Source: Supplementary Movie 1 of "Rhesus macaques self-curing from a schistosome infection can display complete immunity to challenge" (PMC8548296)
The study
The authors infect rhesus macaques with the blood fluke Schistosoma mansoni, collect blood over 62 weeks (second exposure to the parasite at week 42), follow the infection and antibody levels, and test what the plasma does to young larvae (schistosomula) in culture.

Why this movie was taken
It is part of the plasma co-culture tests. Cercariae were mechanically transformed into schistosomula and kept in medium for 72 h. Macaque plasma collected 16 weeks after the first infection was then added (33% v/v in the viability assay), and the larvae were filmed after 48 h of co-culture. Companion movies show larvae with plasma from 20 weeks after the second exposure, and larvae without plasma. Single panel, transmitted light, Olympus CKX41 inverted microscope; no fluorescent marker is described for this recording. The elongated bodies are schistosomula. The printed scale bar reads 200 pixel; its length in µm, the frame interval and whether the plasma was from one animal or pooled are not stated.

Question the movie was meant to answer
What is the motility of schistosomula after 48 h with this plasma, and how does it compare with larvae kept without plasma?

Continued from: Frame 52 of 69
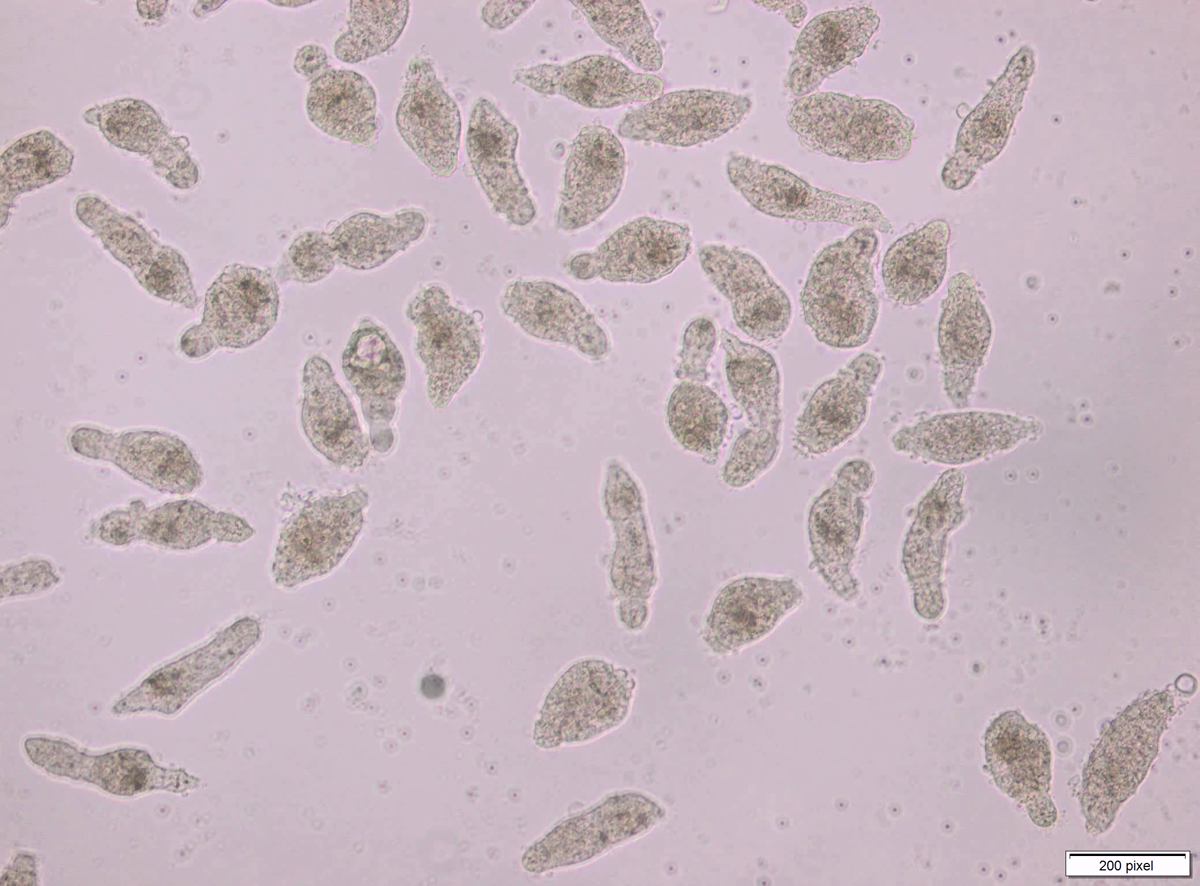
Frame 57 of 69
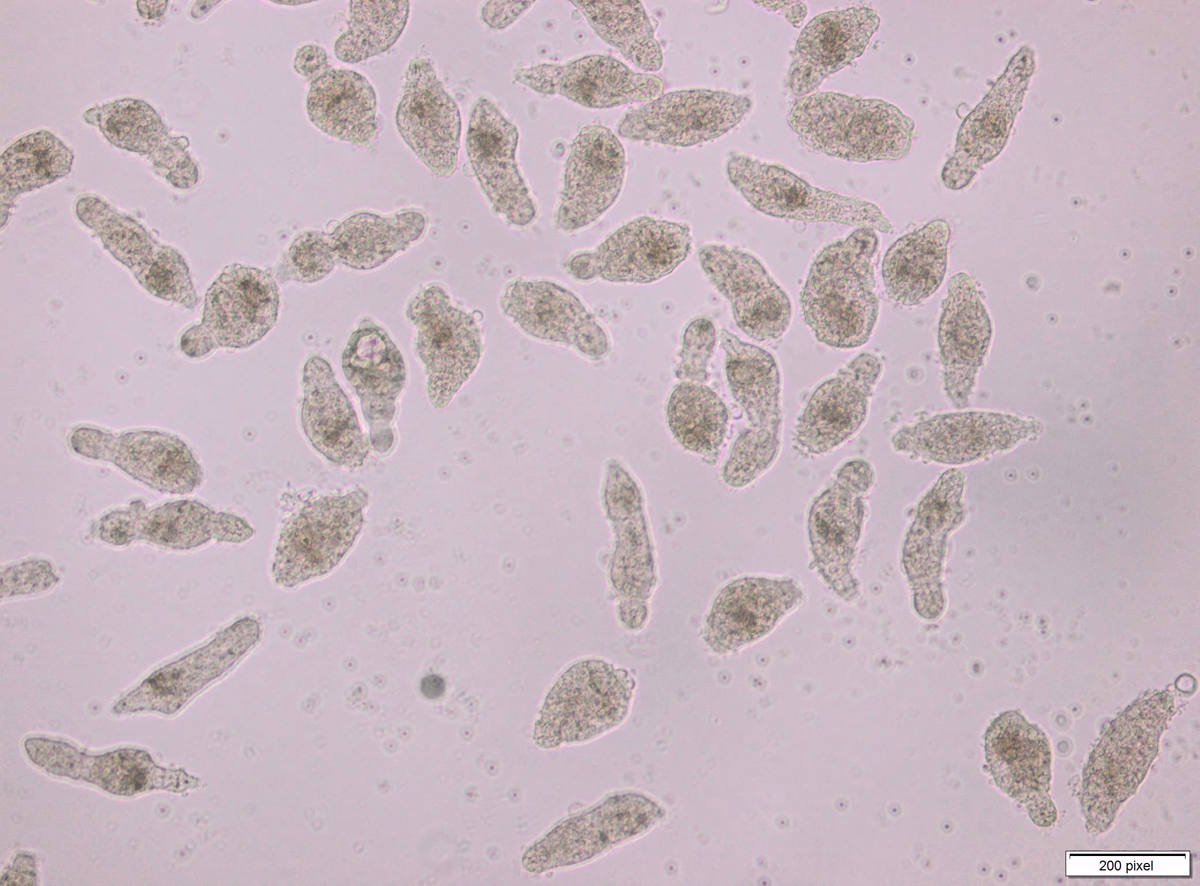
The edge larva continues to move, its plump part receding toward the field edge and its narrow end becoming slimmer. Elsewhere the schistosomula remain motionless across these five frame steps. In the open-sided cluster, two larvae point narrow ends almost against the flank of a third, yet none of the three probes, recoils or bends, and the beaded margins neither grow nor shed.

One route to inactivity would not need a ruptured tegument. After transformation, schistosomula come to depend heavily on glucose, which enters through transporters in the tegument, one of them in its outer membrane; suppressing these transporters roughly halves uptake or more (PMC2880588). If antibody or plasma protein coating the surface hindered that uptake, muscle could run short of ATP while the body kept its outline. This is a guess: the frames show neither bound antibody nor energy state, and plasma itself supplies glucose. Failed nerve signalling to the muscle would look the same, so for the still larvae death and paralysis remain unresolved.

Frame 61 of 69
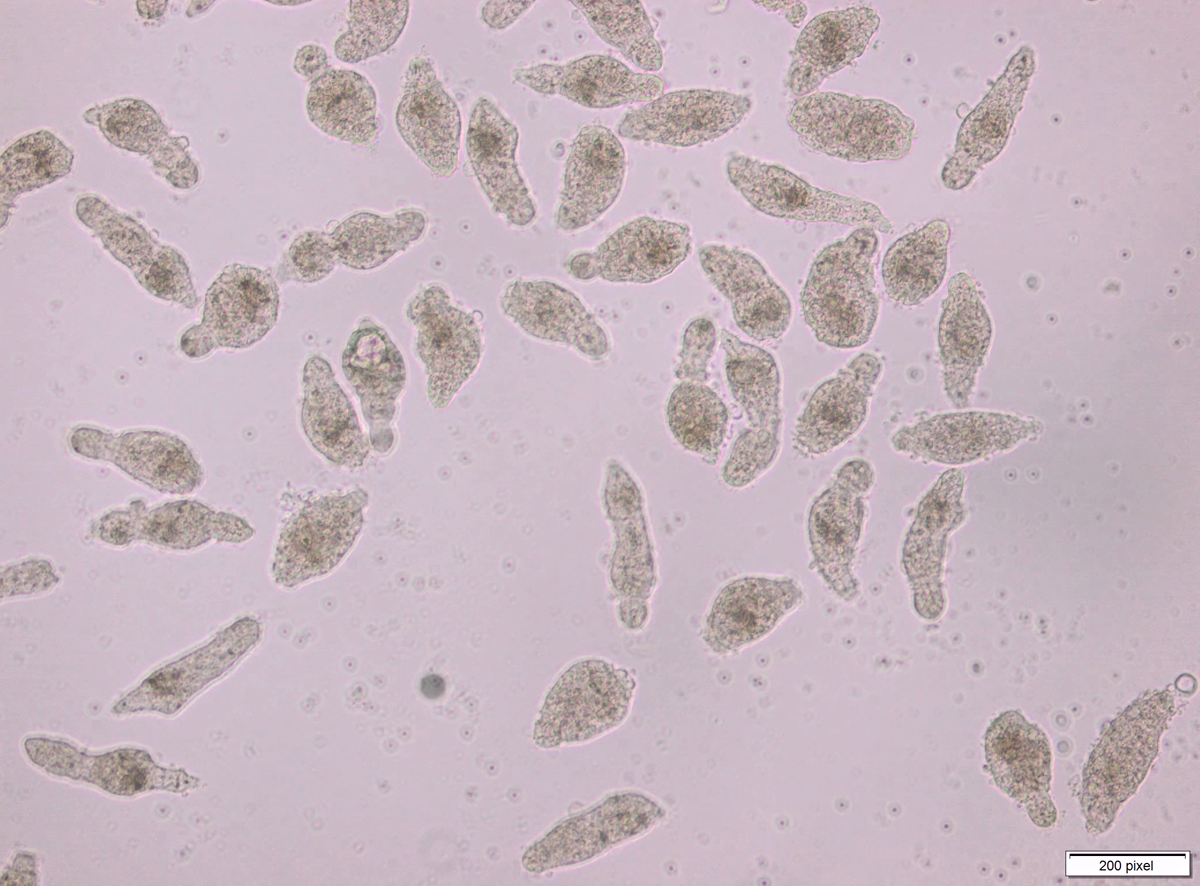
The edge larva pushes its narrow end outward again, after its earlier withdrawal, while its plump part stays near the field edge. Repeated extension and retraction of one tip is active muscle work. The other schistosomula remain inactive over these four frame steps. The two larvae pointing toward the flank of a third neither extend nor withdraw, waists hold, and the dark internal masses stay put, with no visible twitch in the intervening frames.

The fringe of small beads and short projections on several of these still bodies also neither grows nor comes away. In other work, living schistosomula renew the outer tegument membrane and can shed bound antibody with it. A persistent fringe could therefore mean that shed membrane or plasma protein has piled up on a surface no longer flexing to dislodge it, or that the tegument has stopped renewing itself. Both are guesses: renewal takes much longer than a few twitches and may not show in a recording this short, and the fringe's composition is unknown. Death, paralysis and the responsible plasma component, if any, remain unresolved for the still larvae.

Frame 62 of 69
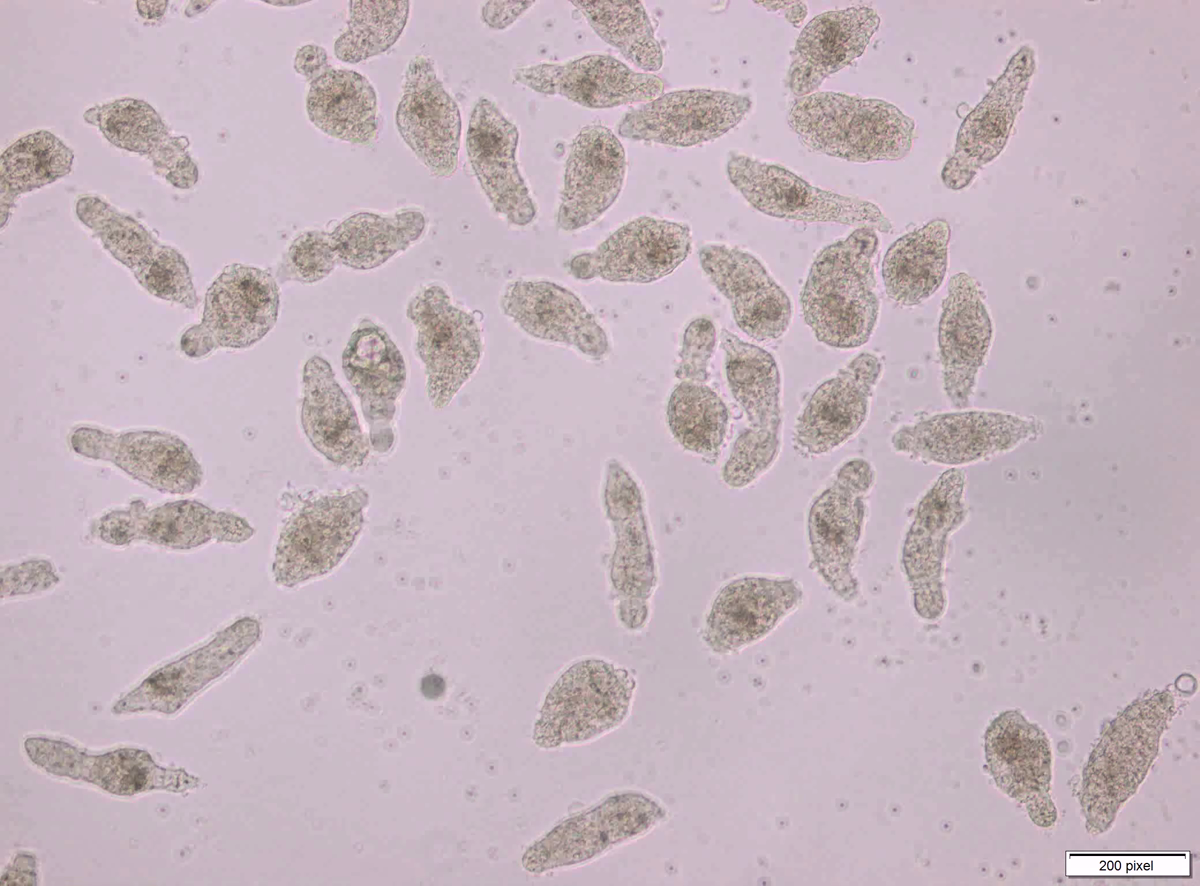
The edge larva changes only slightly in this single frame step, its narrow end staying extended. The other schistosomula do not move: the two larvae pointing at the flank of a third keep the same narrow gaps, and their tapering ends, the waists of their neighbours and the dark internal masses stay in place. Body-wall muscle still looks inactive throughout the rest of the group.

The fine texture changes across the whole field, as at earlier compression refreshes, so it shows neither new granulation nor tegument breakdown. The fringe of beads and short projections is still there along the same margins. This supports the frame 61 observation that the material persists, since compression could have carried a stale image of it forward between refreshes. It does not show whether the fringe is shed membrane or plasma protein, or whether the tegument beneath is still renewing itself. Death, paralysis and the plasma's role stay unresolved.

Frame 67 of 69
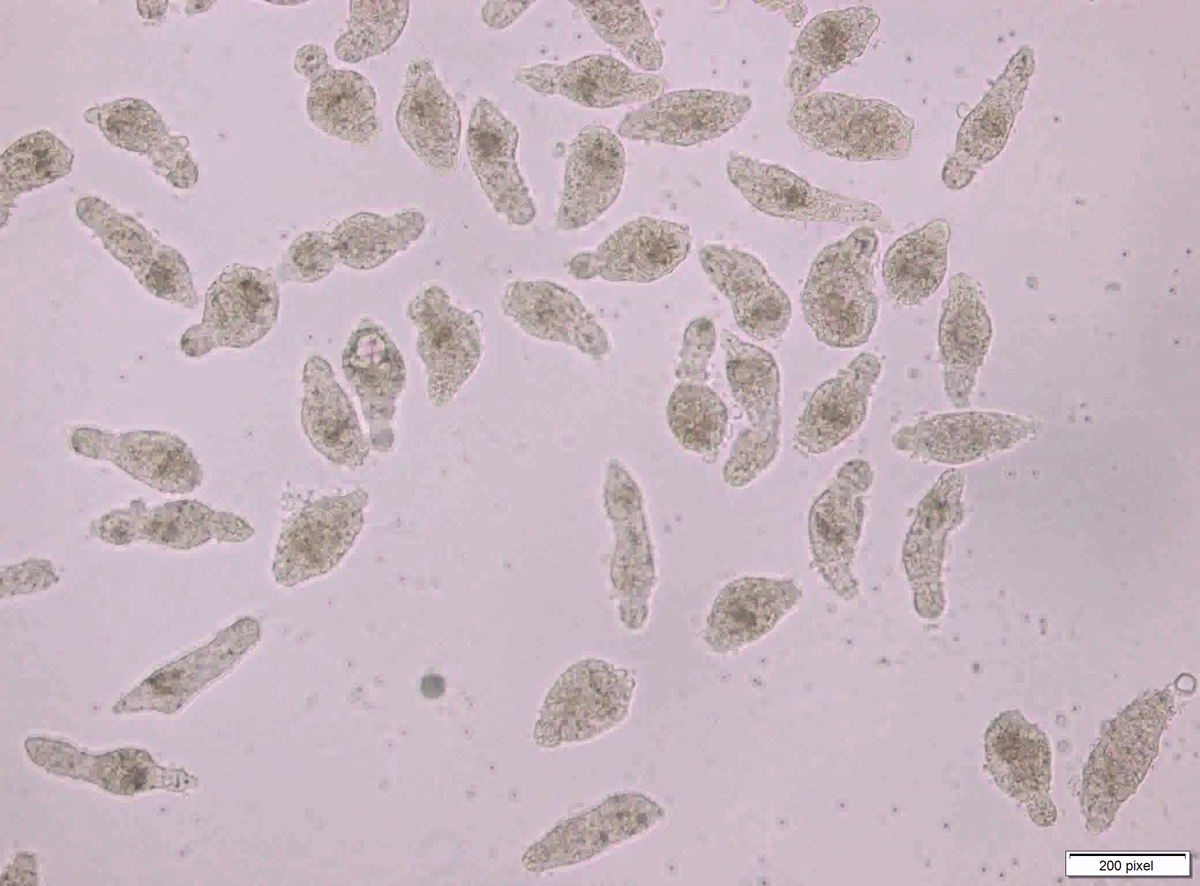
The edge larva appears to draw its visible parts slightly toward the field edge, although compression smoothing blurs the detail. The other schistosomula still do not move over these five frame steps. The vacuolated larva keeps its clear spaces and the pale, rounded tip of its narrow end, its slender neighbour stays at the same distance, and bodies and waists elsewhere hold their form. The softer granules and margins are compression smoothing, not healing of the surface.

With the recording nearly over, the striking feature is that only the edge larva has been active, while the still larvae range in visible condition from smooth and slender to vacuolated or fringed. Whatever stopped them therefore seems to have reached almost the whole group, whether or not it left visible damage, as a soluble plasma factor at 33% could, with differences between individuals sparing at least one.

A shared condition such as cooling on the microscope could also reduce activity, since schistosomula are less active below host temperature and stage heating is not stated, but it would have to spare one larva in the same field. Larvae without plasma, filmed equally long outside the incubator, would control for that. Death and paralysis remain unresolved.

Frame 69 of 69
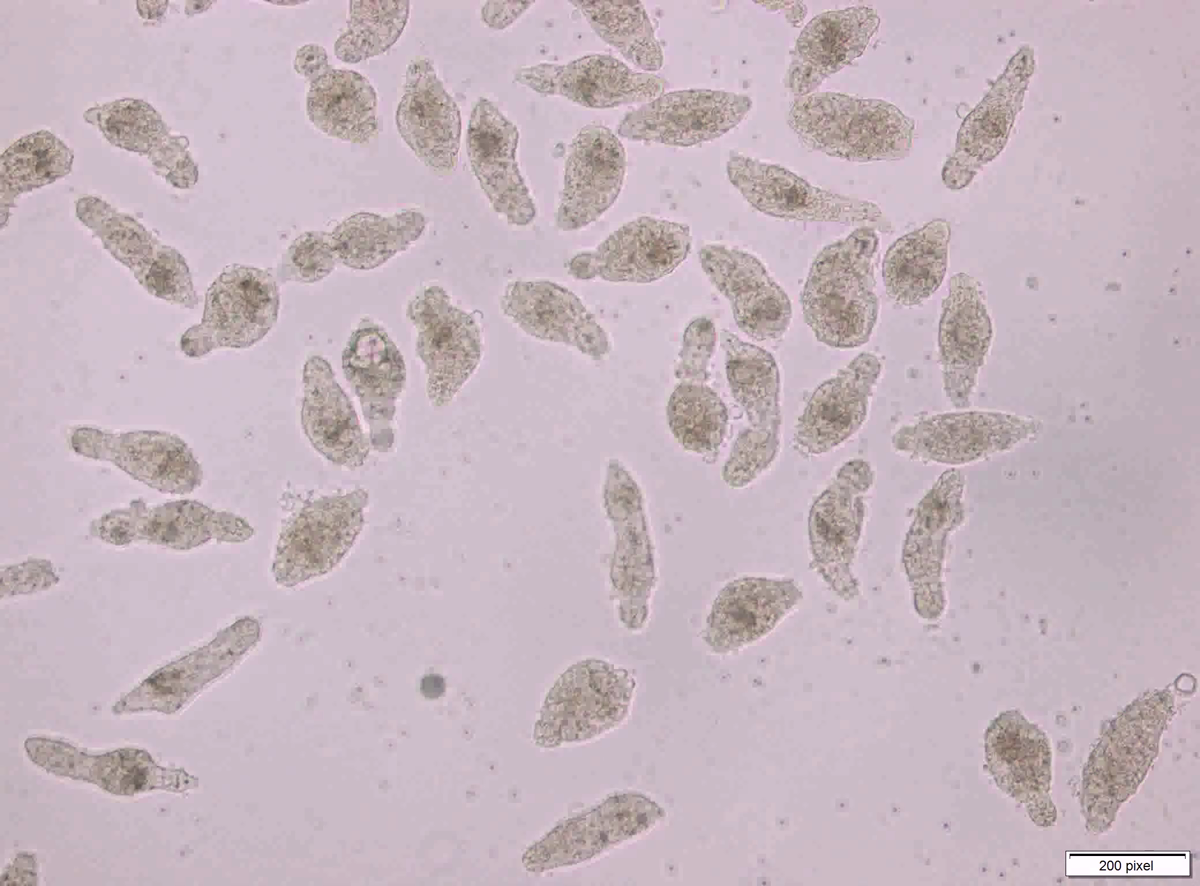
The fully visible schistosomula end the recording as they began it: over these last two frame steps no body shortens, bends or extends its narrow end. The curved larva keeps its posture beside its knob-ended neighbour, and the vesicle between them stays put. The edge larva is still as well in these steps, but it ends in a different posture from the one in which it started, with its middle bent out of view.

For this movie the answer is therefore very low motility after 48 h with this plasma: one larva in a group of about 49 visibly moves. The group's size partly offsets the unknown duration: even if each healthy larva contracted only now and then, dozens acting independently should have shown more movement, and the single active larva shows that the recording is long enough to catch it.

Sustained failure of the body-wall muscle is the likeliest state for the rest, probably with death in the more granular or vacuolated larvae, though a dye or recovery test would be needed to show it. Larvae kept without plasma can show whether stillness accompanies plasma exposure; antibody, complement and other plasma components would still need separating.

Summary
Schistosomula move by opposing circular and longitudinal muscle beneath a living tegument, the surface that plasma contacts. From frame 1 to 69, all but one of about 49 larvae (some cut off by the field edge) hold their length, bends and waists, and their dark contents stay in place. Texture changes about every five frames, for example at frames 22, 37 and 52, are compression effects.

One larva, cut off by the field edge near a knob-ended larva, moves through most of the recording. Its narrow end draws back slightly up to frame 17, then pushes out from frame 22 to 37 by roughly a seventh of a typical larva's length, withdraws by frame 52 and extends again by frame 62. Its middle meanwhile arches out of view, leaving two separate parts by frame 52. Its neighbours stay fixed and the tip reverses direction, so this is active bending and stretching rather than drift.

Most larvae therefore appear to have lost body-wall muscle activity before filming, while at least one kept it. Granular interiors, beaded margins and one vacuolated body suggest injury, but none visibly progresses. Real times are unknown because the frame interval is not stated.

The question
After 48 h with this plasma, motility is very low: one partly visible larva moves (compare frames 1, 37, 52 and 62), and all the others show no detectable movement. The mover also shows that the recording lasts long enough, and conditions permit enough activity, for posture changes, so a brief pause or cooling explains the general stillness less well.

The companion movie of larvae without plasma looks very different: most larvae stretch into long, slender forms, bend and retract. Over 36 frames of each movie, about 71% of the area covered by larvae changed there, against about 0.3% here. With plasma from 20 weeks after the second exposure the value was about 2%, from a few moving larvae. Frame intervals may differ between the movies, and each is one field, but the contrast is too large to rest on that alone.

So stillness accompanies plasma exposure. What the movies cannot show is death, which needs a dye or recovery test, or that antibody is responsible. In other work, serum from rhesus macaques never infected with schistosomes already impaired young larvae strongly, with a few survivors of reduced motility (PMC8103320), so pre-infection plasma or purified IgG is essential.

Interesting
1. One larva stayed active among still neighbours. Its outline is clean, without the beaded fringe of many still larvae. The few larvae that move clearly after second-exposure plasma tend to have cleaner outlines than their still neighbours, and margins in the no-plasma movie also look mostly smooth. It may have resisted through a better-masked or faster-renewing tegument, or simply be dying later. I am sure it moved, but unsure why. Tracking individuals over 48 h, with staining for bound IgG and complement and a viability dye, would test this.

2. Still larvae keep different postures, including fixed waists (frames 1 to 69). Muscle may have failed at different moments, locked locally, or the body wall may have stiffened. I am sure of the postures and unsure of the cause. Filming onset, with calcium or ATP measurements and a relaxant, could separate these.

3. Beads, small vesicles and one loose tuft persist on many margins. They could be tegument blebs, shed membrane, or plasma protein and immune precipitate. I am moderately sure they are attached and unsure what they are. Swollen bodies with clear spaces also occur among the larvae without plasma, so the vacuolated larva here is weaker evidence of plasma injury than the fringe. Electron microscopy, membrane dye and anti-IgG staining could identify the fringe, with heat-inactivated and pre-infection plasma as controls.

